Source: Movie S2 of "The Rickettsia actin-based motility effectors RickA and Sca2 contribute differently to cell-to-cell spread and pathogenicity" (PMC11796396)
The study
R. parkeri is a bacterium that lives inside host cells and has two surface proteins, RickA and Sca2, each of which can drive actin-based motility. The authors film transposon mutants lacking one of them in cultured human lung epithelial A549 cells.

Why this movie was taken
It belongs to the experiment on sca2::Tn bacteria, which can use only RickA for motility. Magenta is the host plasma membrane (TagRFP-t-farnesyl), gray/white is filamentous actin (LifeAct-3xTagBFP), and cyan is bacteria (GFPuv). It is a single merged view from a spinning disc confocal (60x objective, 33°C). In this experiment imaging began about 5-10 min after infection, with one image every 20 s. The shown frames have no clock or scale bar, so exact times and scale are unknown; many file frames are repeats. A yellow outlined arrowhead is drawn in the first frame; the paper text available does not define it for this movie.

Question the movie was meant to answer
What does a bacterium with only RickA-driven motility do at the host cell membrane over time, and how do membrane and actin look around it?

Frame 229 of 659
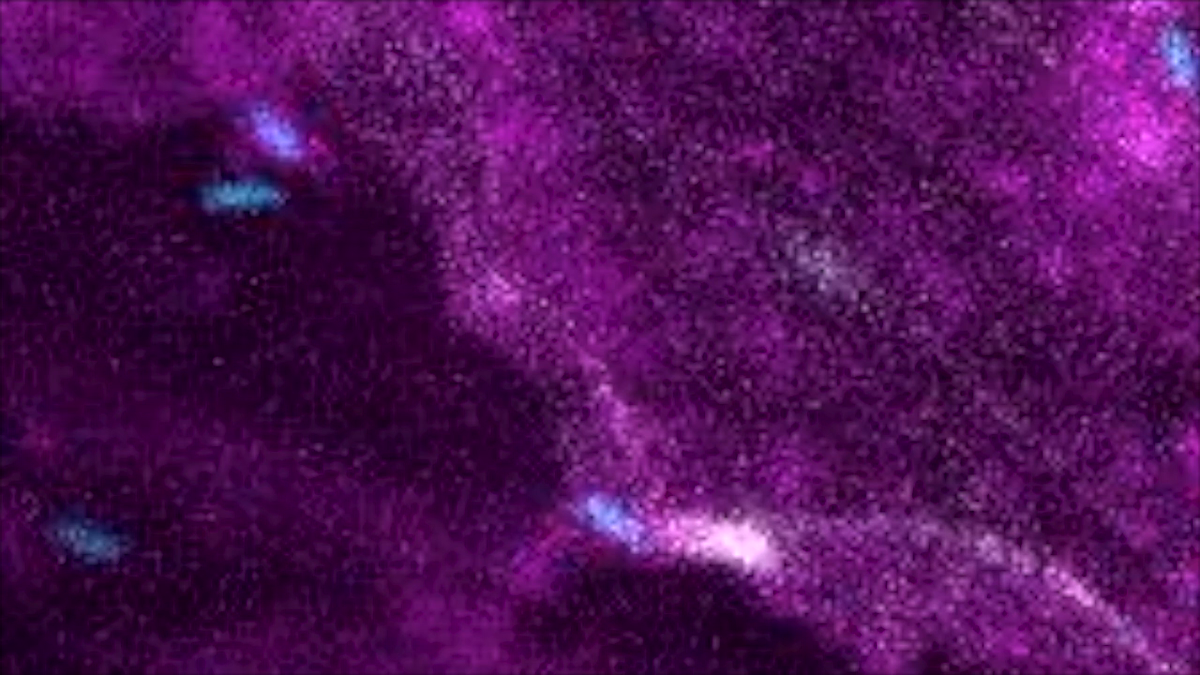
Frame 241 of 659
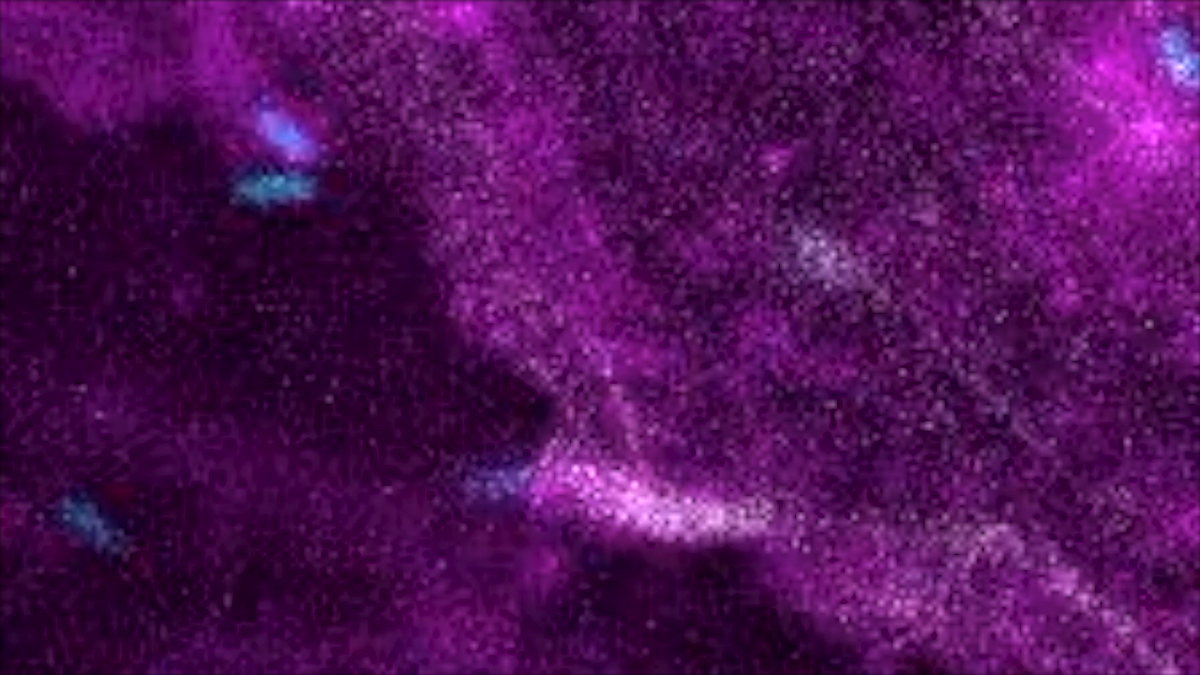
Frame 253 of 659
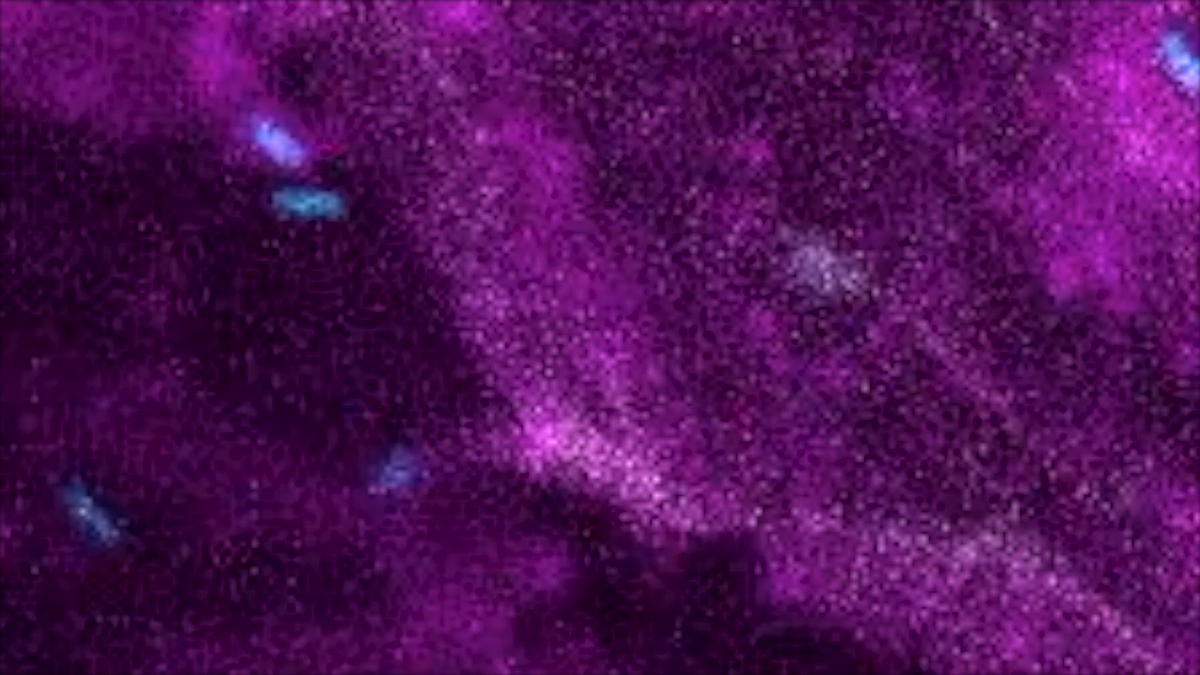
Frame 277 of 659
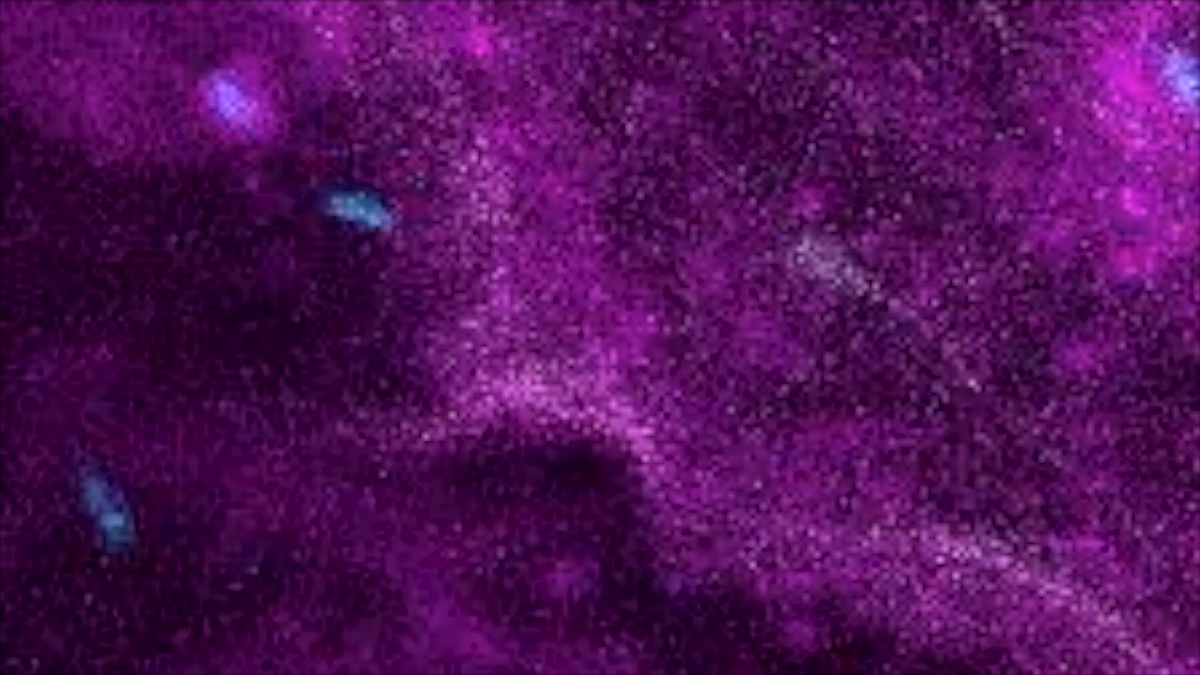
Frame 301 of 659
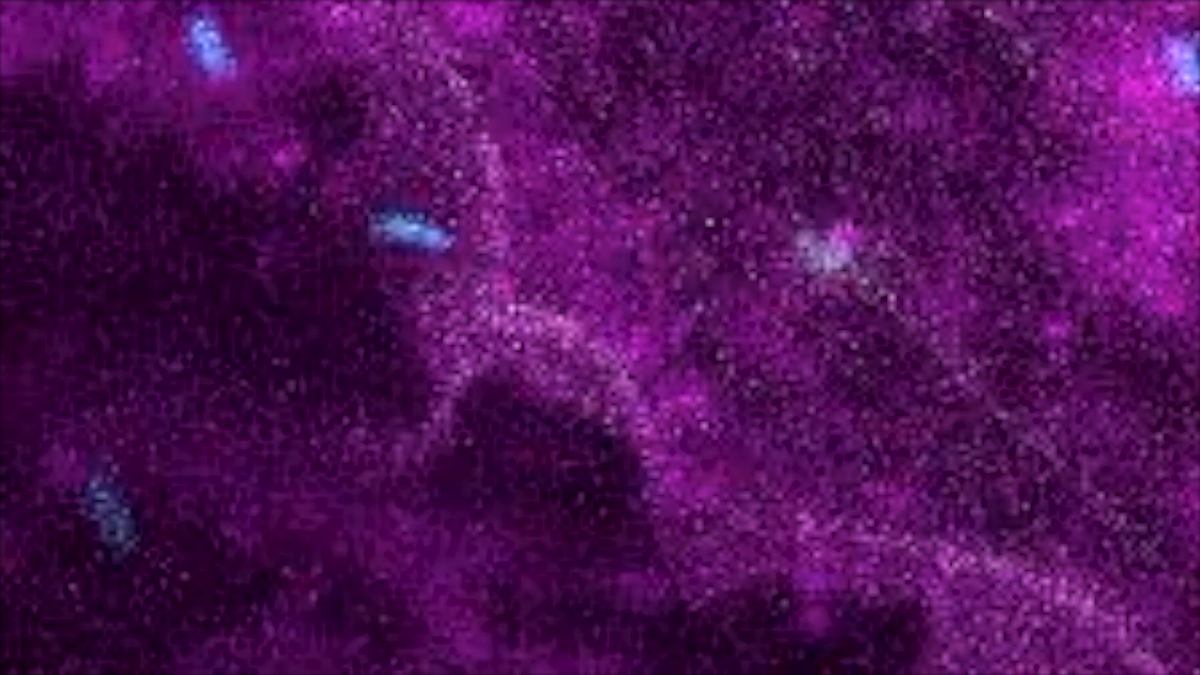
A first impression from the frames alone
Bacterium parts from its actin tail outside the lamella, then a LifeAct strand appears across the gap. Seen: by frame 253 the dimming tail and a bright farnesyl patch stay at the margin while the bacterium lies farther out with no LifeAct above background behind it. From 277 a thin LifeAct strand runs from the edge toward its last position. Inference: RickA-Arp2/3 assembly may stop once the bacterium is in a narrow protrusion. The bacterium could coast, be pulled, or be released, and the host could later fill the stalk with actin and make it retractable. That order (loss of the bacterial tail, then a host-like strand) would explain a failed protrusion. Tilt out of focus and a retraction fibre remain alternatives.

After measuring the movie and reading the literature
Bacterium briefly outruns its actin tail, then retracts
In one bacterium and one image, a Rickettsia pushing out of its host cell sits beyond a gap of very little actin while its bright tail fades at the cell edge; a faint strand then shows nearby and a bacterium returns on that side, which fits the protrusion's own stalk leaving and re-entering the focal plane but does not prove it.

What cannot be tested comes first. There is no z-stack, no separate channels, no nucleator label and no second failed event, so neither mechanism nor continuity of the stalk can be shown.

A Ricketttsia that can use only RickA runs along the host edge, turns outward and enters a protrusion that fails. The first reader proposed that it left its tail behind and that the host then built a strand across the gap.

The first half holds in one bacterium and one image. The file has 55 real images. The bacterium takes near-equal steps from 229 to 241 to 253. LifeAct is contiguous at 229 and 241; at 253 it drops to 8-12 between the bacterium and a fading patch at the edge. The gap is not quite empty: 7.9 against 2.8 +/- 1.4, and clipping could hide more. At 241 the bacterium was dimmer, yet its tail was plain, so defocus of the bacterium or a colour lag does not explain the gap. A neck arched out of plane still could: the 253 spot is shortened and then vanishes.

The second half is weaker. A strand is faint at 265, clear at 277-289 and gone by 325; it carries membrane label as well as LifeAct. It lies 30-40 px from the earlier position, and the original gap line stays dark, so it does not fill that gap. At 337 a spot with actin appears on its side and moves in, with bacterial colour from 349. I favour the protrusion's own stalk returning to focus as it retracts, at about 55%. The missing strand at 325, the offset, and the free-bacterium-like colour ratio at 253 count against it. New host actin, an unrelated fibre and a passing bacterium are not excluded.

The gap beside the bacterium is seen in 0 of 2 other RickA movies: S1 keeps a strong tail at 5 of 5 time points and S4 a weak signal at 7 of 7 readable ones, though S4's stalk nears background farther back.

The paper reports 14 of 26 retractions and says that bacteria in protrusions maintain their tails; in the text and figures I opened it does not mention this gap. In Shigella, collapse of neck actin to a membrane tether, and retraction, are established. What is left as new is at most one Rickettsia example. A fast z-stack with raw channels would decide: a continuous, weak stalk at the moment of the gap would make this ordinary.

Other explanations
(1) RickA/Arp2/3 assembly stops in the neck and host actin later fills the stalk (first reader), about 12-15%. For: order gap then strand; 241 as internal control. Against: no nucleator label; residual G; gap in 1 image; the original gap line never fills; re-entry into plane gives the same order.
(2) Retraction fibre or ruffle unrelated to the bacterium, about 15-20%. For: the donor edge is retreating and reshaping; strand off the 253 position and gone at 325. Against: no strand in those columns at 217-241; a bacterium returns on its side. The test of comparing edge sites no bacterium passed was not run.
(3) The 253 spot is a free bacterium drifting by, about 5-10%. For: free bacteria cross the field, and its G/(B-R) of 0.98 is in their range (0.86-1.2) rather than the runner's 1.2-2.2 at 205-241. Against: equal steps; no spare bacterium nearby in adjacent images; R 81 is above that of most free ones.
(4) Delay between colour channels, under 5%: nearly the same step to 241 gave no gap.
(5) Clipping or compression can hide weak tail actin but cannot remove a tail of the 241 strength.

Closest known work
Nearest: PMC12165337 (opened). Shigella: actin in the protrusion neck collapses, leaving a vacuole-like protrusion on a membranous tether; 23% of protrusions in mock-treated cells retracted, and under PIK3C3 inhibition tethered vacuoles also retracted. Same: neck F-actin loss, thin tether, retraction. Differs: species; collapse is normally a step towards success; no actin re-entry stated. Left as new: at most one Rickettsia example, in one image.
PMC11796396 (opened): same movie; reports retraction and says tails are maintained.
PMC4786538 (opened): Shigella review, neck collapse to a tether; formins and myosins in protrusions.
PMC3728924 (opened): review; Shigella tails thought to switch from Arp2/3 to formins in protrusions, the idea nearest the first reader's.
PMC12421892 (opened at keywords): Listeria protrusion dynamics; passages returned do not address tail loss.
PMC8593688 (abstract only): mDia1 actin coat at recipient-cell invaginations.

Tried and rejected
Spliced or unequal frames: rejected. Channel delay: rejected with 229 and 241. Unmixing the merge: saturation and compressed chroma make weak bacterial colour unreliable, so non-detection at 265-337 is not proof of absence. Distances stay in pixels because the movie has no scale bar. Profiles in S4 at 793 and 865 were unreliable (dim bacterium; blob merged with the cell edge), so only 7 of 9 are used. S1 tail points were placed by hand. Ten searches returned no Rickettsia report of tail parting in a protrusion; the wild-type R. parkeri work cited as ref 16 was searched for and not found, so prior description there cannot be excluded.

